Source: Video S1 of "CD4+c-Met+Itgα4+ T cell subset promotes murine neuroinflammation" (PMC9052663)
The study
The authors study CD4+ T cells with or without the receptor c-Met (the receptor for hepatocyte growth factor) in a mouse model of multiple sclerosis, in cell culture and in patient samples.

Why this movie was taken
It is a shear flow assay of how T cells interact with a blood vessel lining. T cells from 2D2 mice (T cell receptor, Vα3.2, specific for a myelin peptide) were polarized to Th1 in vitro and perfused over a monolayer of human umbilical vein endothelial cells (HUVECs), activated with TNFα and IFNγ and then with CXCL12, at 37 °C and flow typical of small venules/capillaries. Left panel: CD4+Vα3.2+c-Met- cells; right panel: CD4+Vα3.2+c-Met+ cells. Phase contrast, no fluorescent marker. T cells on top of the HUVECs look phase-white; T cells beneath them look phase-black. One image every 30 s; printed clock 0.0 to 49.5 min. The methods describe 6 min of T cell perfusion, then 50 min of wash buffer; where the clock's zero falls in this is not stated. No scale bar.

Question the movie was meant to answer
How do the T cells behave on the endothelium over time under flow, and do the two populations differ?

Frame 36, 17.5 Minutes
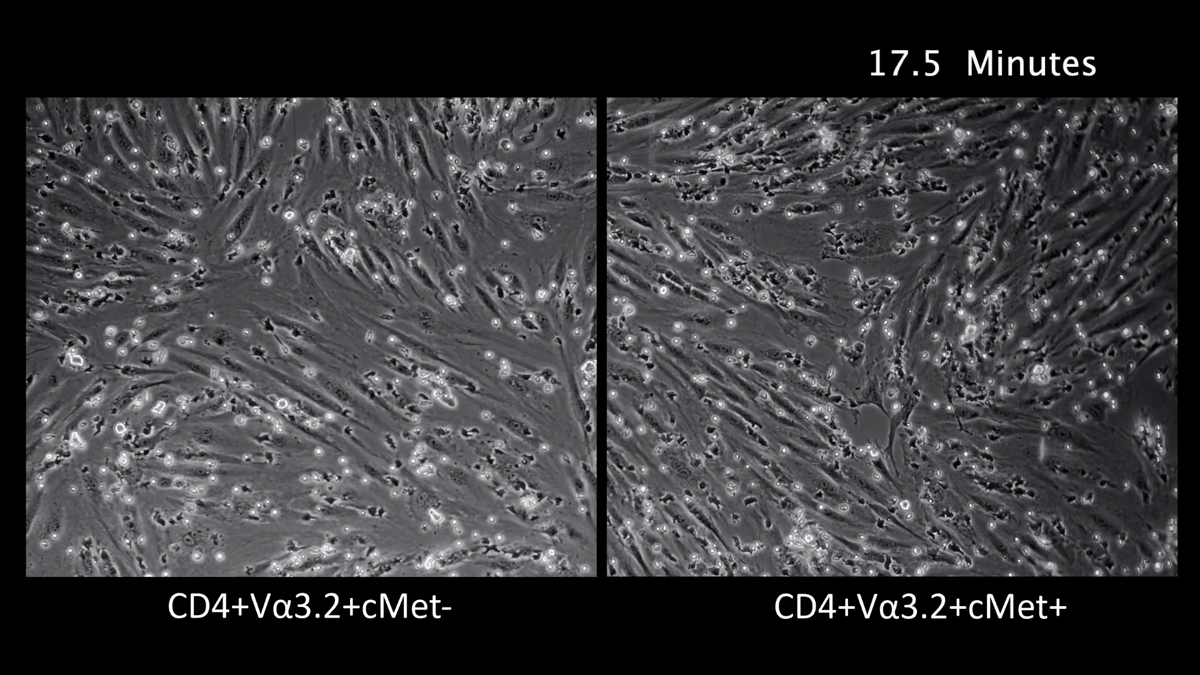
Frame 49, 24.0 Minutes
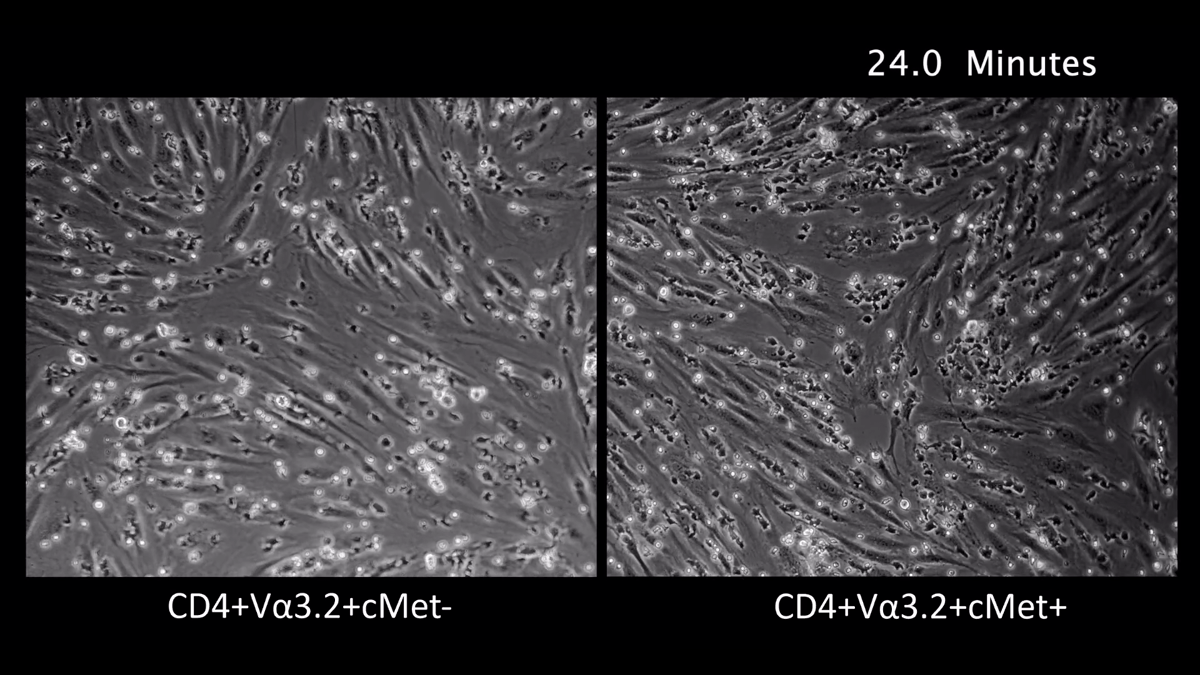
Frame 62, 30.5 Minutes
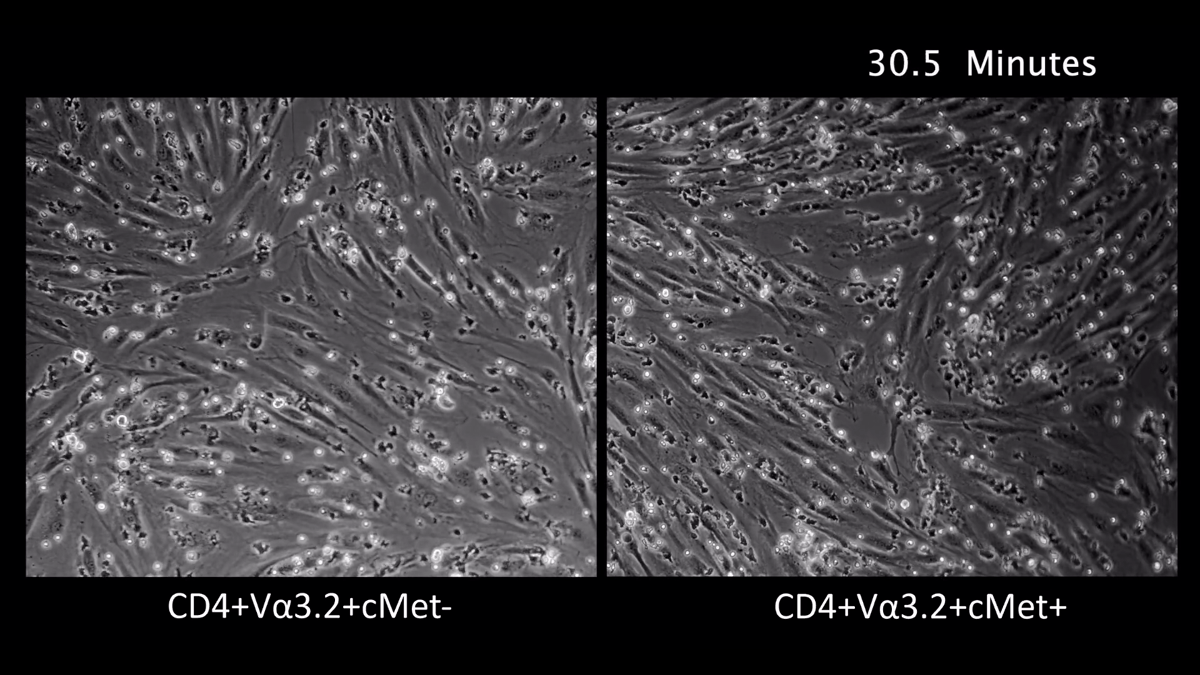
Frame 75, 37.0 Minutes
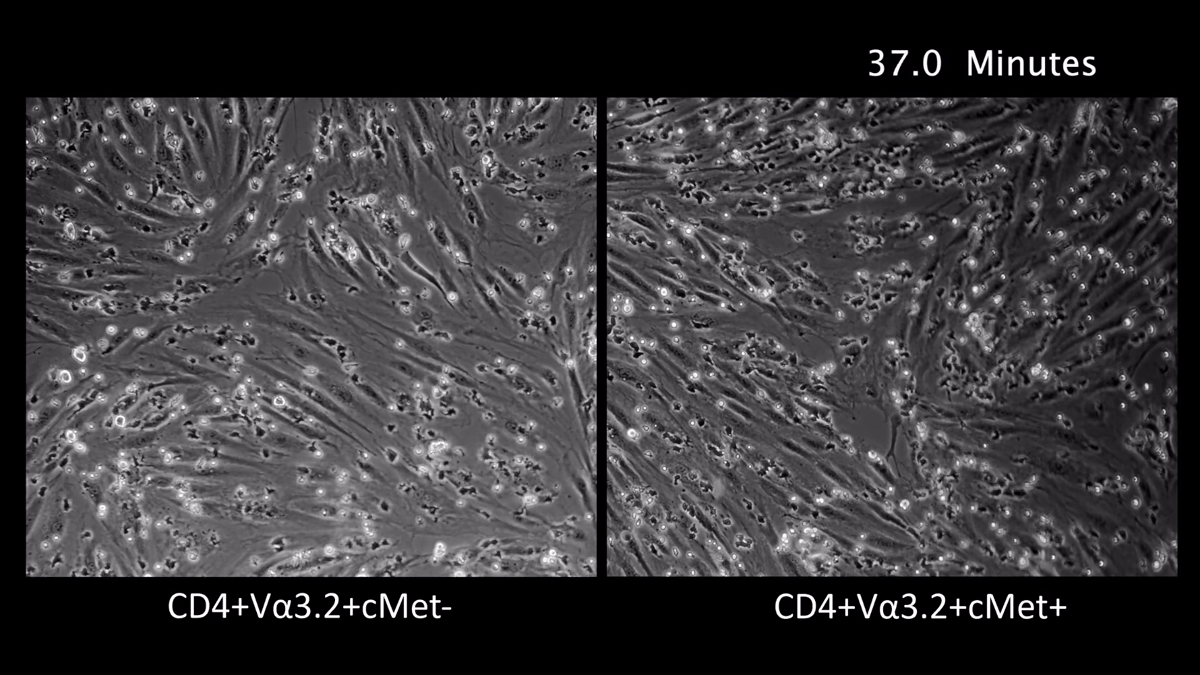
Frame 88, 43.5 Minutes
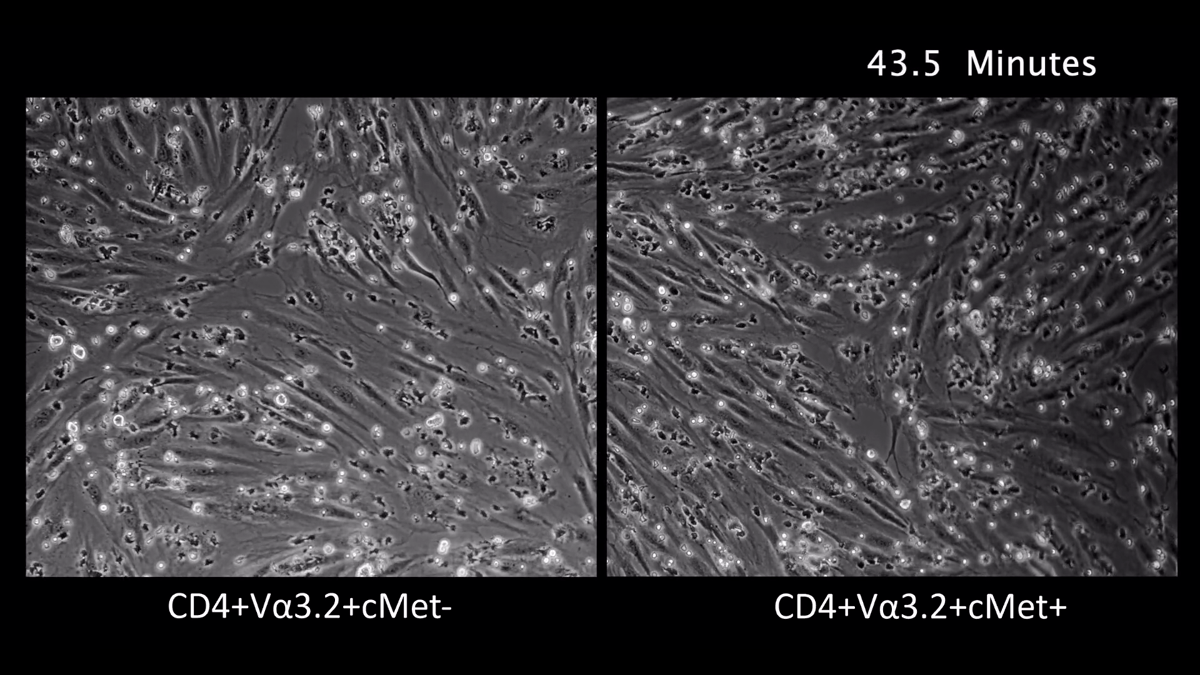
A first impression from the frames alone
T cells beneath the endothelium repeatedly gather around endothelial cell bodies and disperse, out of step between neighbours. Frames: dark T cells form a rim or row over the broad cell's centre. They thin by about 30 min, pack by 37 min, stretch back into a row by 43.5 min and break up by 49.5 min. The neighbouring group forms a ring near 24 min, then an arc, a compact group and an arc again on a different schedule. Knowledge: T cells under endothelium can be steered by focal adhesions and nuclei. Inference: each endothelial cell may offer a temporary pocket whose room, adhesion or chemokine changes with time. Because the changes are local and reversible, flow drift or one shared cue is unlikely. The background says nothing about dynamics after crossing.

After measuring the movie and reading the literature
T cells stay pooled under some endothelial cells
After crossing a cultured vessel lining, T cells collected under the central bodies of two neighbouring lining cells and kept moving there for about half an hour, changing the shape of the groups without a repeated cycle of gathering and dispersing.

The cycle of gathering and dispersing, which made the first reader's finding interesting, did not hold up: it was absent in 2 of 2 groups named. The T cells, the place and the shapes are real.

T cells that slip under the endothelium turn phase-dark and keep crawling. In the c-Met+ field they collect around two neighbouring endothelial cells in which two nuclei seem visible beforehand. The picture does not drift. The lower group fills by about 20 min, stays similar for most of the film and loosens near the end. The upper group, said to thin at 30 min, pack at 37 and break up at 49.5, had dark fractions of 0.078, 0.066 and 0.072 near those times. It dips at other times, but neither group varies more than other regions of similar occupancy. No period stands out and the two are uncorrelated. A single slow change cannot be excluded in a film this short.

What does hold is place. With a mask that keeps only moving dark objects, 23 of 32 hotspots in the c-Met+ field and 19 of 33 in the c-Met- field were still in the top quarter half an hour later, and the maps correlate 0.50 and 0.44, where shifted maps reach 0.09. Only 12 and 9 stayed in the top tenth. Cells rearrange within the lower group over minutes while its outline stays, and the thin strip between the groups is nearly empty from 20 to 40 min.

Whether nuclear zones are the rule is less clear. Occupancy was higher near 19 of 25 and 14 of 20 nuclei, but more than twofold at only 7 and 5. It beat chance in the c-Met+ field (0 of 400 shifts) and not in the c-Met- field (p=0.13). I chose the nuclei by hand after seeing the maps.

Seen: stable places and changing shapes. Untested: how long one cell stays, and why. More room, fewer adhesions, local entry or attraction between T cells would all fit; phase contrast separates none of them.

The source paper counts captured and transmigrated cells only; the images of Fig. S3 could not be opened. The nearest paper opened, on neutrophils under HUVEC, already describes confined random milling and focal adhesions as obstacles, with few cells beneath the nucleus. T cell papers describe steering by adhesions and nuclei. What may be new is small: two shared, long-lasting groups under endothelial cell bodies, in one field.

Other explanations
1. Temporary pockets that open and close (first reader). FOR: shapes change, A dips at frame 81, B loosens at the end, B's slow trend is near p=0.06. AGAINST: 0 of 2 groups follow the claimed order, no excess fluctuation. About 10%; a slow pocket change is not excluded.
2. Plain random crawling over the whole underside. FOR: movement inside looks random. AGAINST: stable maps with a moving-only mask, empty gap. Simulated free walkers: 12-18% left in B's footprint after 28 min if persistent, but 55% if very diffusive; entry not simulated, so this is weak. About 10%.
3. T cell-T cell attraction or following, seeded by a site. FOR: touching chains; following reported in PMC5810271. AGAINST: nothing measured separates it. About 20%, may be combined.
4. Optical bias from thick dark endothelial bodies. FOR: spindle bodies pollute the first masks; removing static texture lowered map correlation from 0.72/0.57 to 0.50/0.44 and made the c-Met- nuclear result non-significant. AGAINST: A and B cells are plain by eye. About 30% for the panel-wide nuclear enrichment, under 5% for A and B.
5. Cells on top. Phase-white cells are distinct and few over A and B; no z data. About 5%.
6. Local entry: pools form where cells crossed. Not tested; about 20% as the seed.

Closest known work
Nearest: PMC8167051 (opened, passages). Neutrophils under HUVEC crawl fast, randomly, with little net displacement, blocked by focal adhesions, and prefer endothelial cells with fewer. Same: confined milling and unequal endothelial cells. Differs: neutrophils; 'not so many' are seen beneath the nucleus, while here A and B hold pools around and apparently over nuclear zones.
PMC5810271 (opened, passages): T cells under endothelium guided by focal adhesions and nuclei, followers use widened paths. Differs: single or successive cells, no long-lived pools in the passages read.
PMC4800500 (opened, a long section): T cells under aligned bEnd.3 pass nuclei smoothly with brief contact; longer roaming around nuclei only after lamin A knockdown. Differs: prolonged pooling here without knockdown, on another endothelium.
PMC8835708 (opened, passages): lymphocytes accumulate beneath giant multinucleated endothelial cells in fixed human aorta. Similar place, since A and B look binucleate; static tissue.
PMC8437435, PMC9715433, PMC6527389: search summaries only, not opened.
LEFT AS NEW: many Th1 cells sharing a place under one endothelial cell body for about 30 min, clear in 2 groups of one field.

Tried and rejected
Fixed dark threshold outlined spindle endothelial bodies. First minima counter found 8-12 'cells' at frame 13, when A and B had few dark cells, so its Fano factors are discarded; a deeper counter (Fano 0.67 for A, 0.39 for B) still counts texture and merges packed cells and is not used as evidence. Tracks were few and short (25 and 20; median life 8 and 9.5 frames; A's median step of 1 px suggests texture), so there is no residence measurement. First nuclear enrichment (p=0.037 and 0.013) became stronger in c-Met+ (0 of 400) and non-significant in c-Met- (p=0.13) with the moving-only mask; the stricter result is kept. Early moving map (frames 19-30) against late gives only 0.24 and 0.13, so the map builds up after crossing or the early one is noisy. Binucleate cells as a rule: not supported, one at 74,346 was only moderately occupied.

